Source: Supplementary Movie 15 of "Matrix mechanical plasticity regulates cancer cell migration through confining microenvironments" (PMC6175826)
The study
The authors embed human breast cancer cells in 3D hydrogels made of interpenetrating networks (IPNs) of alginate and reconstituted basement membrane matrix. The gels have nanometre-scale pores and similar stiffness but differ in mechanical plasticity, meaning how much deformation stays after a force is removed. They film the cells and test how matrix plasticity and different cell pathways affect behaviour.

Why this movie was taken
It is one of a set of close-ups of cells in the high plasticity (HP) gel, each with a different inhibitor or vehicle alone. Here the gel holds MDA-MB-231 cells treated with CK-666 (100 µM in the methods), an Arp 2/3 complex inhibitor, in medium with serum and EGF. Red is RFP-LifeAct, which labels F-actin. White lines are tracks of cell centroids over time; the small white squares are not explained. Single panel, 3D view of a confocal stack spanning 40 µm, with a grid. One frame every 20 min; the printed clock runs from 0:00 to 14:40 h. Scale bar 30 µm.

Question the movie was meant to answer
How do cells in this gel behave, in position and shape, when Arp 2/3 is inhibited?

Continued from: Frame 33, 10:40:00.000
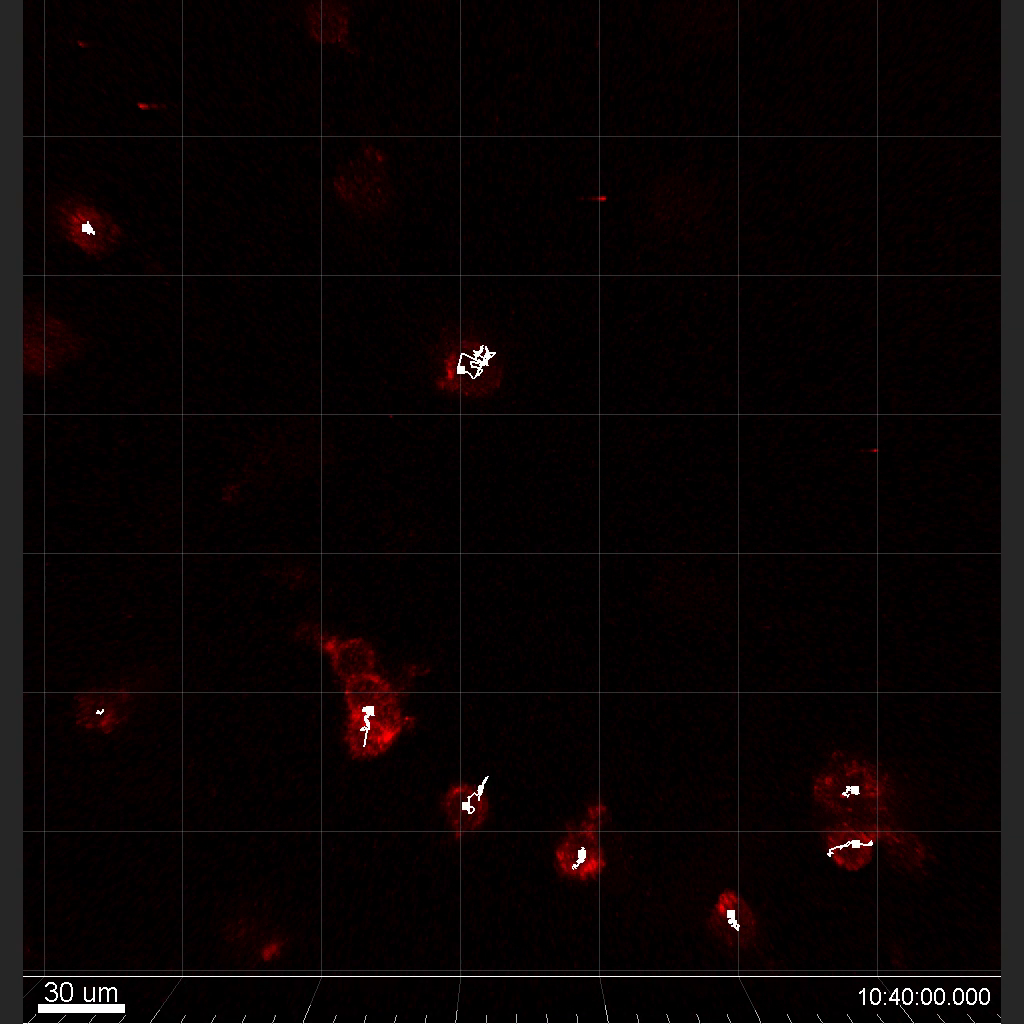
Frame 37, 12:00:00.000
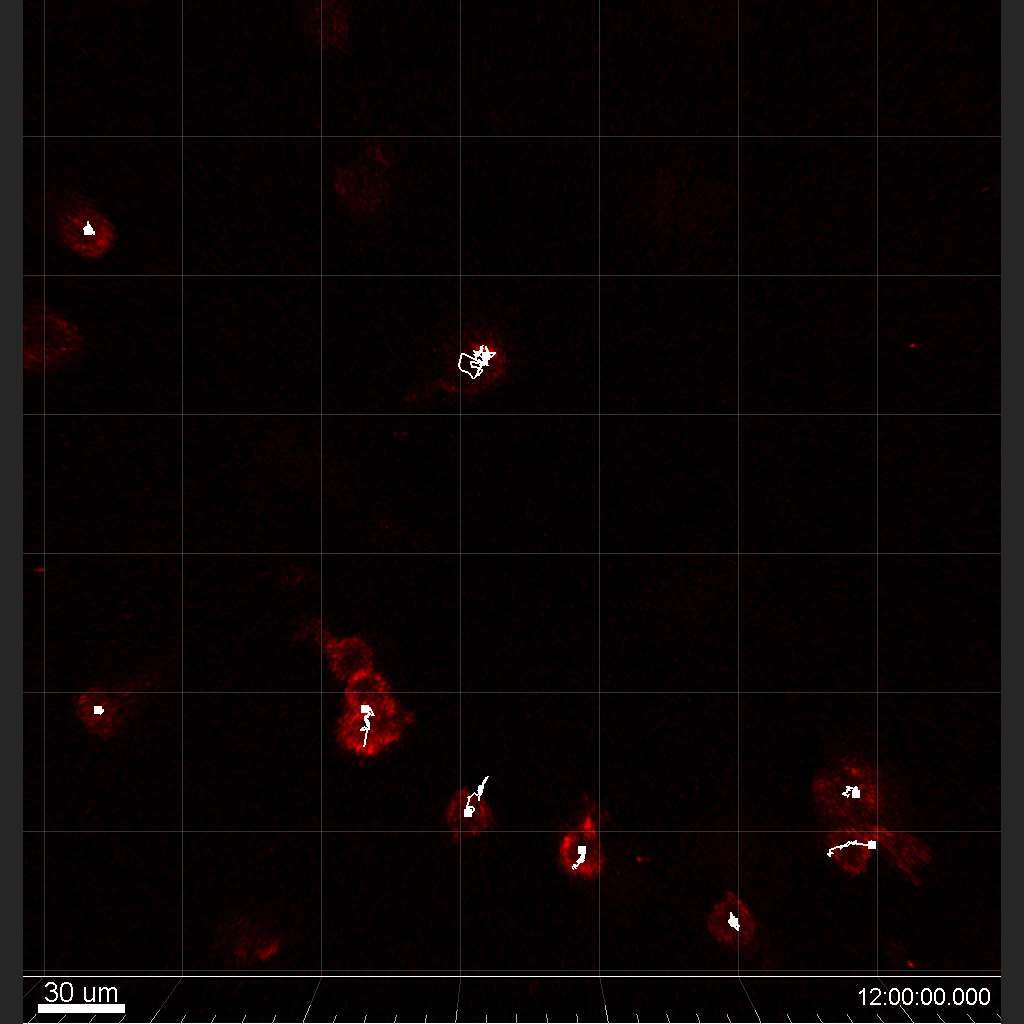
The central cell keeps re-polarizing its cortical actin while its body stays almost fixed. The dense F-actin zone stays on the flank that carried the process, reaches the upper edge by 11:20, and lies on the opposite side by 11:40. The centroid jumps about 9 µm in that last step with little change in outline; 20-minute sampling cannot show whether the zone travelled or was rebuilt. By 12:00 a faint thin process is visible again on the vacated flank, which fits re-use of an earlier channel, though the gel is unseen.

In the lower left pair, the rounded cell extends a club-shaped side protrusion of about 12 µm at 11:00 and loses it by 11:20. Its upper lobe persists as a closed F-actin ring through 12:00, so a third overlapping cell, or a held constriction, is more likely than a passing contraction.

The neighbour's process narrows but remains, so it was not fully retracted, and its body has edged slightly closer. In the lower right pair, the fan beside the lower cell gains F-actin and that cell's centroid shifts about 5 µm toward it, while the rounded body stays put: here the track follows actin in the protrusion, not travel.

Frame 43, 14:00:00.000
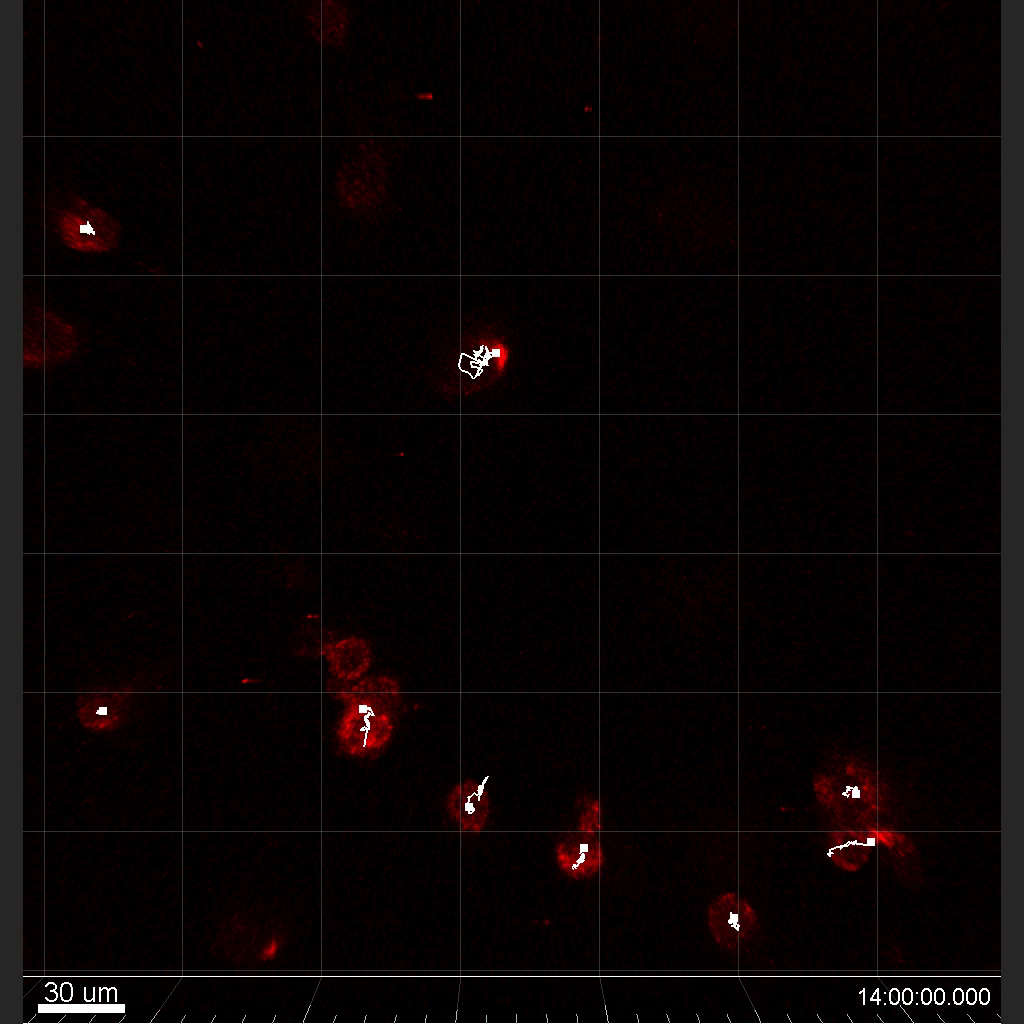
The cells are still redistributing cortical F-actin with little body movement, now 14 hours in. In the central cell the dense zone settles on the side opposite the faint process, staying there instead of circulating as before, and becomes a compact patch at the edge by 14:00. The process is no longer detectable then, and the centroid shifts about 3 µm toward the patch, again mainly following actin.

In the lower left pair, the rounded cell shows a focal F-actin spot near its waist at 13:00. By 13:20 the narrow upper ring has given way to a broader lobe. Relaxation of a held constriction would fit, but by 14:00 that lobe is about half as bright as the body and stands behind a separate rounded outline, which fits an overlapping cell equally well. The partner's tip draws back at 12:40, reaches faintly about 10 µm further at 13:00–13:20, and condenses at 13:40, without its body following.

The neighbour's process persists but is blunter. In the lower right pair, F-actin at the base of the fan builds up and peaks at 14:00, with the centroid almost unmoved, perhaps contraction or new assembly.

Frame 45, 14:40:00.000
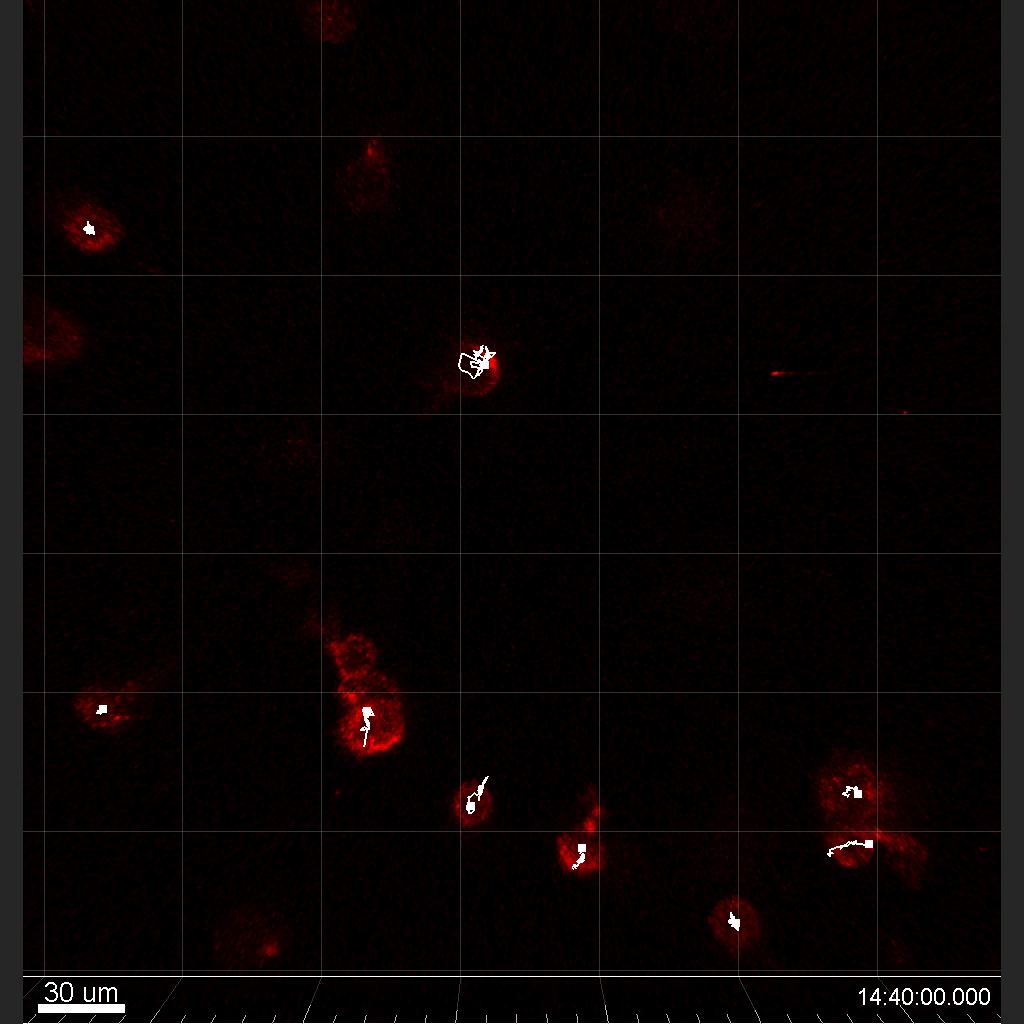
The cells end the movie as they have behaved throughout, recycling F-actin between cortex and protrusions with little body travel. In the central cell the compact patch spreads into a weaker crescent along the same flank by 14:20. The centroid returns about 6 µm, undoing the last step, and a faint process is again detectable on the opposite side at 14:40.

In the lower left pair, the dim lobe and the brighter rounded body still differ in brightness, with a denser lower cortex, so whether they are one cell or two overlapping in depth stays open. The partner's tip flares at 14:20 and fades, leaving a faint extension. The neighbour's process thins, with F-actin condensed at its neck, while the fan beside the lower right cell dims at its base; neither body follows.

Over 14:40 h, then, protrusion and probably contraction continue under CK-666 but carry bodies less than a cell diameter. Branched actin may be needed to widen a path or gain traction, but only comparison with vehicle-treated cells could show that.

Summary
MDA-MB-231 cells in this nanoporous gel must probably deform the network to move. CK-666 should block much Arp2/3-branched actin but leave formin-built filaments and myosin available. The cells kept remodelling F-actin to the end. The tapered cell withdrew its tail by 0:20 and rounded up. The small cell grew thin processes by 2:00 and 6:00, each lost soon afterwards. The central cell put out a process of up to about 20 µm from one flank again and again from 3:00, while its cortical F-actin zone travelled around the edge. The lower right cell acquired a broad, fan-like extension of about 25 µm between about 4:00 and 6:00 and kept it, unless a deeper cell lies there.

Marked centroids stayed within 14 µm of where they began, and many steps reflected actin redistribution or shape change. Bodies did move modestly. The small cell shifts about 5 µm toward its process by 1:40 and about 10 µm the other way between 8:00 and 12:00. The neighbour creeps about 6 µm toward its process, and the lower right cell about 7 µm toward its fan, mostly before 5:20. All are below a cell diameter.

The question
With Arp2/3 inhibited, the cells stay near their starting positions but remain active in shape. Most bodies are rounded, several with thin, blunt or fan-like protrusions that extend, retract or persist. The movie answers the descriptive question clearly for these few cells: the 0:00 and 14:40 frames show the limited displacement, and 5:20, 8:00 and 12:00 show continuing protrusion and F-actin reorganization.

It answers only partly what Arp2/3 does. In the companion vehicle movie of the same gel, 5 of 14 cells tracked for most of about 15 h get more than 15 µm from their start, and one goes 44 µm as its body follows a long process; here none of eight does. Yet many vehicle cells also stay put, and the median farthest distances (12 and 8 µm) are not clearly different in samples this small (P about 0.11). The contrast fits a need for branched actin in turning a protrusion into travel, by widening a path or gaining traction. One field per condition, no measure of drug efficacy and no view of the gel leave that open. CK-666 also spares branching by ArpC1B-containing complexes in vitro [PMC11316031]. Invadopodia cannot be identified from LifeAct alone.

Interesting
First, the central cell's process returns to about the same flank at 3:20, from 4:40 to 6:20, and at 7:00, 8:00, 9:00, 12:00 and 14:40, with losses between. It may re-enter a channel left by plastic deformation; a stable internal polarity cue is an alternative. The recurrence is clear, the cause speculative. Fluorescent matrix or beads could reveal a channel.

Second, that cell's F-actin crescent passes around the cortex nearly twice in one rotational sense, from the upper edge at 4:40 to the same edge at about 8:40, then on to 11:20, before settling on one side. The first lap is less continuous than the second. It could be a wave of assembly or contraction. In Drosophila fat body cells, cortical actomyosin waves need the formin Dia, and knocking down Arp2 makes them rarer [PMC12148041]. I am moderately sure it travels, since 20-minute sampling could miss disassembly and rebuilding. Faster imaging with a myosin reporter, plus formin or ROCK inhibition, would test this.

Third, the neighbour's process tip stays near one place while its body creeps closer. Other cells do not shift with it, so general drift is unlikely; the process may be anchored and pulling weakly. I am fairly sure of the displacement, unsure of traction. Bead tracking with adhesion markers and laser severing of the process would test it.

